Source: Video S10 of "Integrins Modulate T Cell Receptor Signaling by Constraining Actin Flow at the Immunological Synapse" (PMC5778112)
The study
The authors let T cells settle and spread on glass coated with an antibody that triggers the T cell receptor (anti-CD3), with or without integrin ligands such as VCAM-1, which binds the integrin VLA-4. They film actin at the contact surface and test what integrins and the proteins linking them to actin do there.

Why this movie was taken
It is one of a set comparing control cells with cells lacking a linker protein. The cells are human Jurkat T cells stably expressing GFP–actin (green, reports actin) and an shRNA that suppresses talin, a protein that connects integrins to actin. The coverslip carries anti-CD3 plus VCAM-1. Single panel, spinning disk confocal; each frame is a rendered stack of three planes 0.25 µm apart near the glass. The methods give one stack every 1–2 s for 4 min, starting at least 3–5 min after cells were added; playback is 20× real time. No clock is printed. Scale bar 10 µm.

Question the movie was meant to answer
How does actin behave, and how fast does it move, in a talin-suppressed T cell on anti-CD3 plus VCAM-1?

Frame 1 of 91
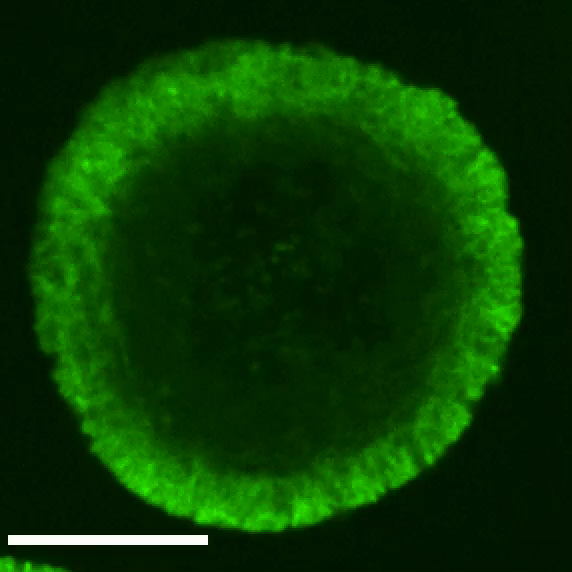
This Jurkat T cell is treating anti-CD3-coated glass as if it were an antigen-presenting cell, and it has already spread into a radially symmetric synapse about 25 µm across. In T cells generally, receptor signalling drives WAVE- and Arp2/3-dependent polymerisation at the rim. Membrane resistance and myosin II contraction push and pull that network inward, while filaments disassemble nearer the centre. VCAM-1 engages VLA-4, and integrins coupled to actin can act as a molecular clutch that resists this flow. Talin is a main link in that clutch, so suppressing it asks whether VCAM-1 can still restrain the actin.

GFP–actin is concentrated in a continuous peripheral band 3–4 µm wide, consistent with a dense lamellipodial network. Its radial streaks and finely scalloped edge suggest many small zones of protrusion. Faint, edge-parallel strands along the inner border are probably actomyosin arcs, though myosin is not labelled. The centre is actin-poor apart from small puncta of uncertain identity. So this cell can spread and build a ring despite talin suppression, perhaps through anti-CD3 attachment, residual talin or other linkers. A single frame cannot show flow speed; that requires following features inward over time.

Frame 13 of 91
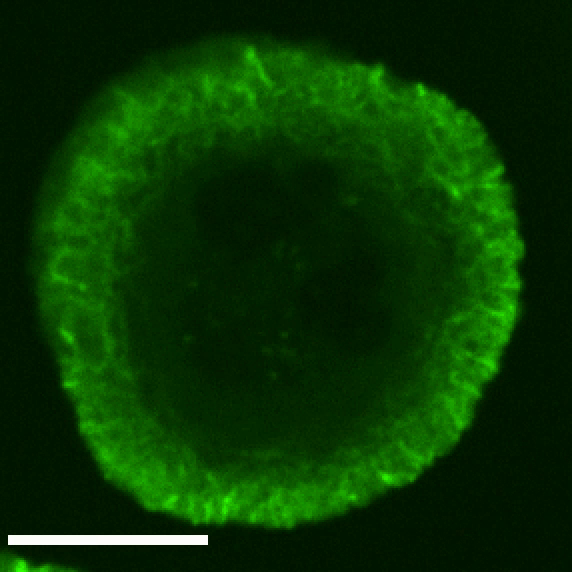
The talin-suppressed cell is already carrying actin steadily from rim to centre while its footprint stays almost the same size, so growth at the edge must be replacing what leaves. Inward flow is visible all round the ring: on the left flank a bright GFP–actin streak that starts at the margin near frame 4 lies about 1.2 µm further in by frame 13. Typical features 1.5–2.5 µm behind the edge move inward about 0.1 µm per frame, or 0.05–0.1 µm/s at 1–2 s per frame. Without a control cell this cannot be called fast or slow.

The fairly even mesh along the upper and left rim has coarsened into discrete radial bundles, including a spike of about 2.4 µm that sharpens near frame 5 and persists. These may be parallel filaments gathered within the branched network, as in filopodia or microspikes, but the bundling protein is unknown. The upper-left margin is now a dim fringe outside the dense actin, so that lamellipodium has either thinned or lifted from the imaged planes. The neighbouring cell stays sharp, which favours a local change over a shift of the whole focal plane. The lower-left flank has pulled in about half a micrometre while the opposite rim holds, suggesting locally weaker protrusion or adhesion; neither change can be attributed to talin loss.

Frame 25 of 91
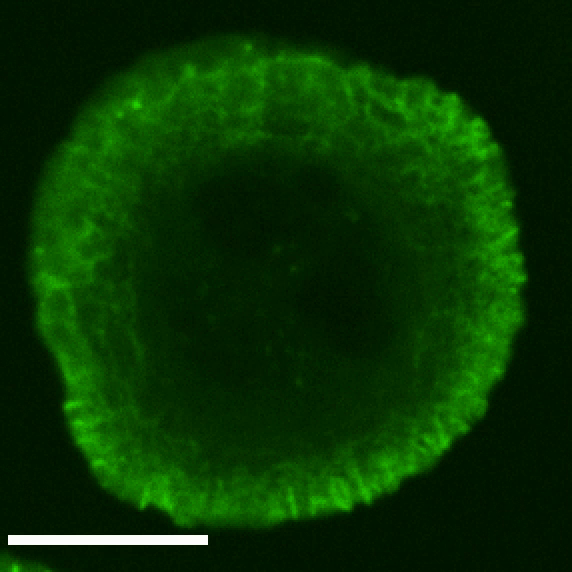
Retrograde flow continues at an unchanged pace and feeds edge-parallel strands at the ring's inner border. On the left flank, a short GFP–actin streak just behind the edge travels about 1.5 µm inward and fades, while a strand further in moves inward by a similar distance and lengthens parallel to the edge. In other Jurkat synapses such arcs are formin-generated and organised by myosin II (PMC6624021, PMC4956410); neither is labelled here. Across the ring, features still move about 0.1 µm per frame, very roughly 0.05–0.1 µm/s, and this alone cannot show whether talin loss released a brake.

The rim outside does more than hold. The lower-left flank that had pulled in pushes out again by about half a micrometre, so assembly there must now exceed the flow, while the upper-right rim dents inward and a small notch opens further round at the lower left. Protrusion and retraction are thus balanced only over the whole perimeter. The top spike also drifted inward and faded, so it was probably a transient bundle carried in the network. The dim left fringe has refilled with actin out to the margin, suggesting renewed assembly or resettling onto the glass, though the uppermost fringe remains dim.

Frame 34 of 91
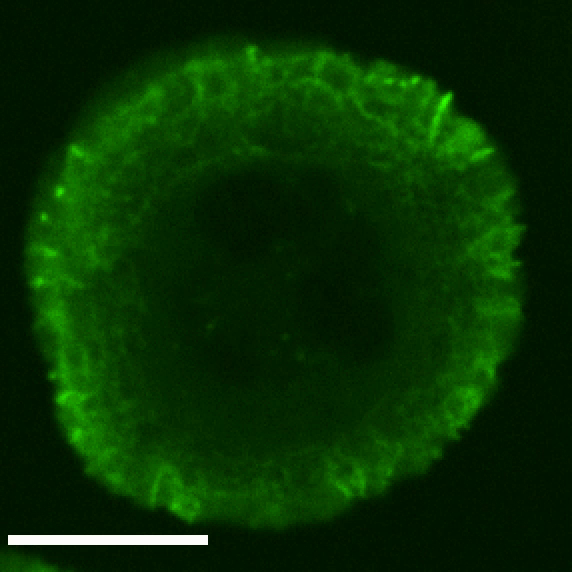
Inward flow persists at about 0.1 µm per frame all round, while the view of the lamellipodium changes from mesh to separate bundles and patches. Much of that change is probably a rise of the imaged planes off the glass: between frames 25 and 29 the neighbouring cell's sharp edge blurs as GFP–actin dims along the lower-right rim. Real local loss of assembly may contribute. Lower bundles move inward by nearly 1 µm, leaving a dimmer skirt outside, and the arc bordering the actin-poor centre at the top advances similarly. At 1–2 s per frame this is about 0.05–0.1 µm/s, in line with the earlier estimates, but still not evidence of a released clutch.

At the upper right, a bright radial bundle forms from a short streak and lengthens to about 2.5 µm. Filopodium-like parallel polymerisation could build it, as could bundling of existing filaments or a membrane fold. The rim around it, dented before, pushes out by about half a micrometre. New puncta along the left margin may be the tips of similar bundles.

The lower-left flank extends by a further 0.3–0.5 µm and its notch has largely filled, while the lower-right edge has slipped back slightly. Spreading is thus being redistributed around the rim, with little net change in contact area.

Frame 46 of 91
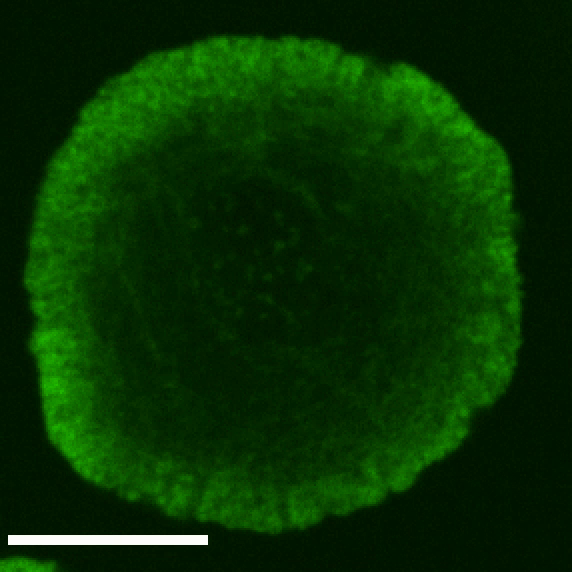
The talin-suppressed cell still has a continuous actin ring flowing inward against the glass, and the abrupt switch in its appearance is probably mostly a shift in imaging depth. Around frames 38–41, the whole rim becomes an even, finely radial GFP–actin mesh, the dim upper fringe fills, central puncta return and the neighbouring cell sharpens, too synchronously for local assembly. Flowing features pass through the switch without a break: one on the left flank can be followed inward at about 0.1 µm per frame from before it to after it. So the view with bundles and the basal mesh belong to networks moving together.

The lower-left margin gains a further 0.6 µm over the interval, faster outward than its own rearward flow can remove actin. The upper-right bundle fades through frame 42 and is lost by 44, so it may have disassembled or lain above the contact. A small notch then opens in the upper-right rim and an indentation in the lower-right rim, suggesting local retraction. A long strand parallel to the left edge persists and edges inward by roughly half a micrometre, consistent with an arc carried by the flow. The central puncta could be actin foci or endocytic structures; GFP–actin alone cannot distinguish them.

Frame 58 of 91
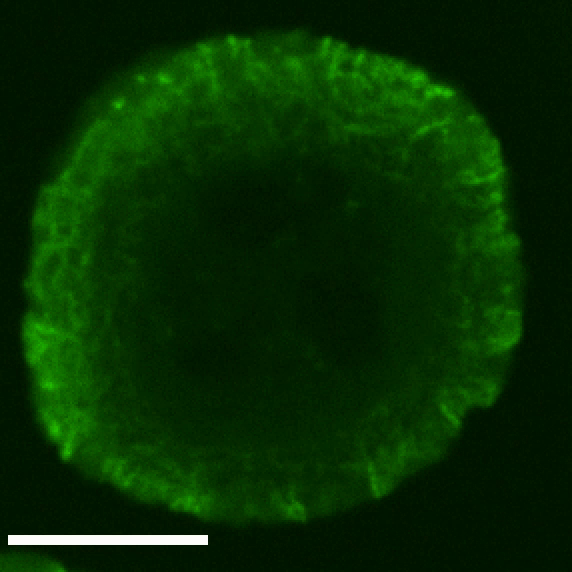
The talin-suppressed cell keeps its broad contact and its inward flow, while the plane sampled through its edge probably drifts upward, this time gradually. Central GFP–actin puncta and the long left strand fade by about frame 55, the upper-left margin dims and the neighbouring cell blurs. Meanwhile, the fine mesh gives way to radial bundles and curved ridges, mostly 1–2 µm long. The return of this earlier pattern supports my depth explanation: a dense basal lamellipodium probably lies beneath ruffles, folds or microspike-like bundles. Real bundling may contribute, but GFP–actin cannot separate the two here, and the vanished puncta and strand need not have disassembled, since bleaching also dims the cell.

Flow is not interrupted by the drift: features all round the ring, including a small actin-poor gap in the left rim, still move about 0.1 µm inward per frame, or 0.05–0.1 µm/s at 1–2 s per frame. Edge remodelling also continues. The upper-right notch fills by about frame 54, and the lower-left and upper rims each gain roughly 0.3–0.4 µm, consistent with renewed local protrusion, whereas the lower-right indentation persists, bordered by a bundle.

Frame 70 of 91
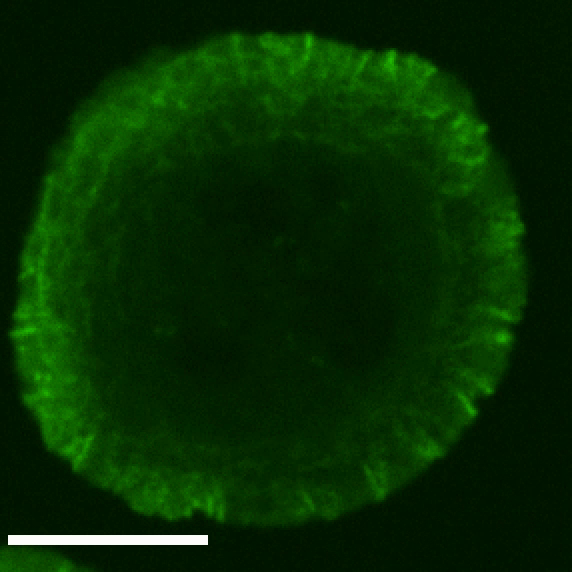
The talin-suppressed cell is still pushing its left rim outward while the actin behind it flows inward. The left margin gains 0.3–0.5 µm over the interval, most of it after about frame 64, and the upper-right margin gains a similar amount. An edge-parallel GFP–actin strand lies at the left margin by frame 64. It ends roughly half a micrometre further in, with newer actin and small puncta outside it. At 1–2 s per frame that is very roughly 0.05–0.1 µm/s, like the earlier estimates and like the rest of the ring, and without a control it still cannot test for a released clutch.

Two radial bundles sharpen within the advancing flank: one projects slightly beyond the left edge, the other reaches about 2 µm and then looks paired. They are probably filopodium-like, though folds remain possible. The lower-right indentation fills by about frame 64, so it was temporary. At the upper right, dense actin comes to lie about 1 µm behind a dim skirt even as the outer margin moves forward, so the skirt is probably a thin advancing edge or basal lamellipodium below the imaged planes rather than a retreat. Faint central puncta return and the neighbour widens, so the imaging plane has probably moved partly back toward the glass, which may exaggerate some of the spreading.

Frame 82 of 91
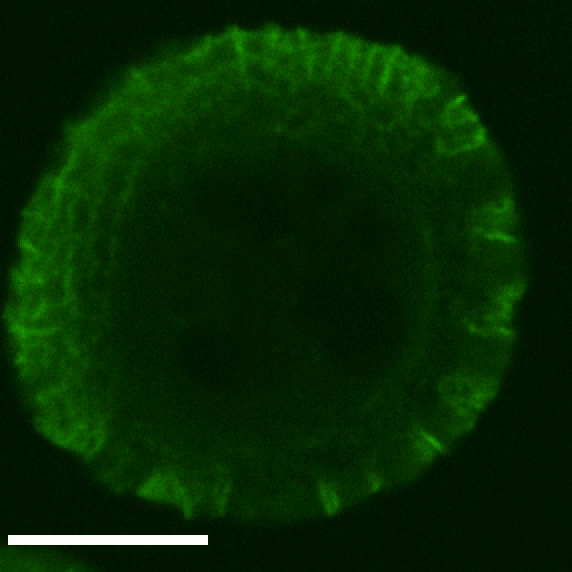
The talin-suppressed cell keeps assembling actin at its left rim while the older network flows inward. The GFP–actin strand that was just inside the left margin moves about 1.3 µm toward the centre in 12 frames, while the margin gains nearly half a micrometre. At 1–2 s per frame this gives roughly 0.05–0.1 µm/s, the clearest support yet for the earlier estimates, though still no test of a released clutch. The radial bundle crossing this flank keeps its outer end near the edge as it lengthens to about 2 µm, as expected if filaments are added at the tip and carried rearward.

Elsewhere, actin separates into bundles and wedges, with dim gaps along the lower and right rim. Patchy assembly could do this, but the fading central puncta and shrinking neighbour suggest the imaging plane has risen again, so basal actin may persist in the gaps. At the upper right, bundles join into a looped structure near the margin, perhaps a fold or ruffle.

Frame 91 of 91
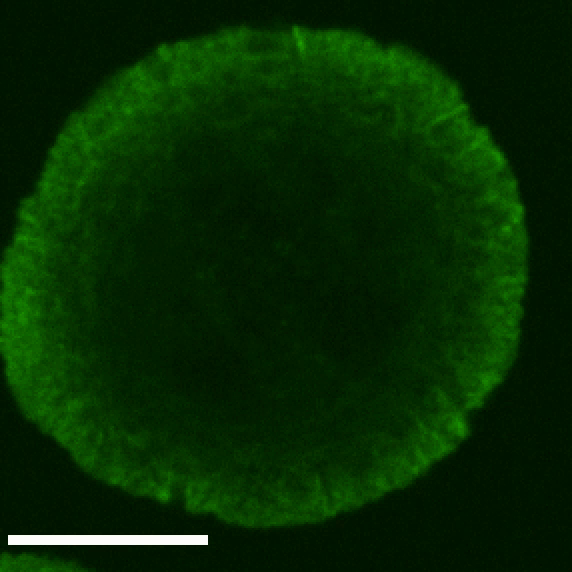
The talin-suppressed cell ends the movie with a continuous lamellipodium against the glass and actin still flowing inward. Between frames 85 and 87 the GFP–actin wedges and gaps give way to a fine radial mesh around the whole rim, while the neighbouring cell sharpens and faint central puncta return. As near frame 40, this is too synchronous for assembly and is probably a refocus onto the basal network. It argues against patchy assembly as the main cause of the gaps noted at frame 82.

The left edge-parallel strand can be followed across the switch, moving inward about 0.8–0.9 µm by frame 89, or roughly 0.06–0.12 µm/s at 1–2 s per frame. It has now been carried more than 2.5 µm from near the margin since frame 66 at a nearly constant pace. It then becomes faint at the inner border, which probably reflects disassembly, though the change of plane and bleaching may contribute. The left margin keeps advancing, by about 0.3 µm, until it meets the edge of the field. Small indentations at the upper right and lower left suggest local retraction. The ring and flow therefore persist despite talin suppression, but only comparison with control cells can show whether the flow is faster.

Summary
The talin-suppressed Jurkat cell has spread on anti-CD3 and VCAM-1 and keeps a treadmilling actin ring. T cell receptor signalling generally drives Arp2/3-dependent assembly at the rim. The network then flows inward, gives way to edge-parallel strands that are probably formin- and myosin-bearing arcs, and disassembles near the actin-poor centre. At 1–2 s per frame, the 91 frames cover about 1.5–3 min. Inward flow is present from the first frames, all round the rim, and continues to the end. At roughly 0.1 µm per frame, actin would cross the 3–4 µm band in about 30–40 frames, so the ring was probably renewed at least twice. Notches open and fill locally. The lower-left and left margin first pulls in, then from about frame 20 advances by more than 2 µm; the upper-right and upper rim gains 1–1.5 µm, while the right and bottom rims change little. Contact area grows about 8%. Changes between fine mesh and bundles or wedges (frames 25–34, 38–41, 85–87 and, gradually, 46–58) are probably mostly changes in imaging depth. GFP–actin signal also falls by almost half, probably largely by bleaching.

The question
Largely answered for this cell. Talin-suppressed actin forms a continuous lamellipodial ring with sustained, centripetal flow. Features 1.5–2.5 µm behind the edge move inward at a median of about 0.1 µm per frame in every part of the movie, slowing only modestly further in; that is 0.05–0.1 µm/s at 1–2 s per frame. An edge-parallel strand followed from frame 66 to 90 gives the same rate. In Jurkat synapses elsewhere, actin flows at about 0.1 µm/s at the edge and slows toward the centre (PMC4956410).

The companion movies suggest that this is flow without the VCAM-1 brake. Measured the same way, the vector-control cell on anti-CD3 plus VCAM-1 moves only about 0.025–0.04 µm per frame and an unmodified cell about 0.035, with many features nearly parked. Cells on anti-CD3 alone, vector control or unmodified, move about 0.1–0.125 over short intervals, like this one. A twofold uncertainty in frame interval does not remove the gap from the VCAM-1 controls. This fits talin being needed for VLA-4 to restrain actin, but it is one cell per condition; residual talin, the exact intervals and many more cells are needed.

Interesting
1. The contact may have two layers: a fine basal mesh with bundles, folds or ruffles above. Synchronous changes around the rim and in the neighbour make a depth effect likely (fairly confident). Flow tracks run through the switches unbroken and at the same speed, so the layers move together or are one network seen at different heights. Thicker, faster stacks with a membrane dye, alongside TIRF, would separate these.

2. The cell spreads asymmetrically. The lower-left and upper-right rims advance while actin there still flows inward at the usual rate, so assembly must outpace flow; local adhesion or signalling could bias it. The advance is clear, though the left rim reaches the field edge; its cause is a guess. Edge and flow kymographs with labelled VLA-4 and Arp2/3, in a wider field, would test this.

3. Indentations return near the same lower-right and lower-left sites (frames 25, 46, 70, 91), with others at the upper right. They could mark weak adhesion or recurrent contraction; chance is possible, and confidence is low. Interference reflection imaging with labelled myosin, then myosin inhibition, would help distinguish these.

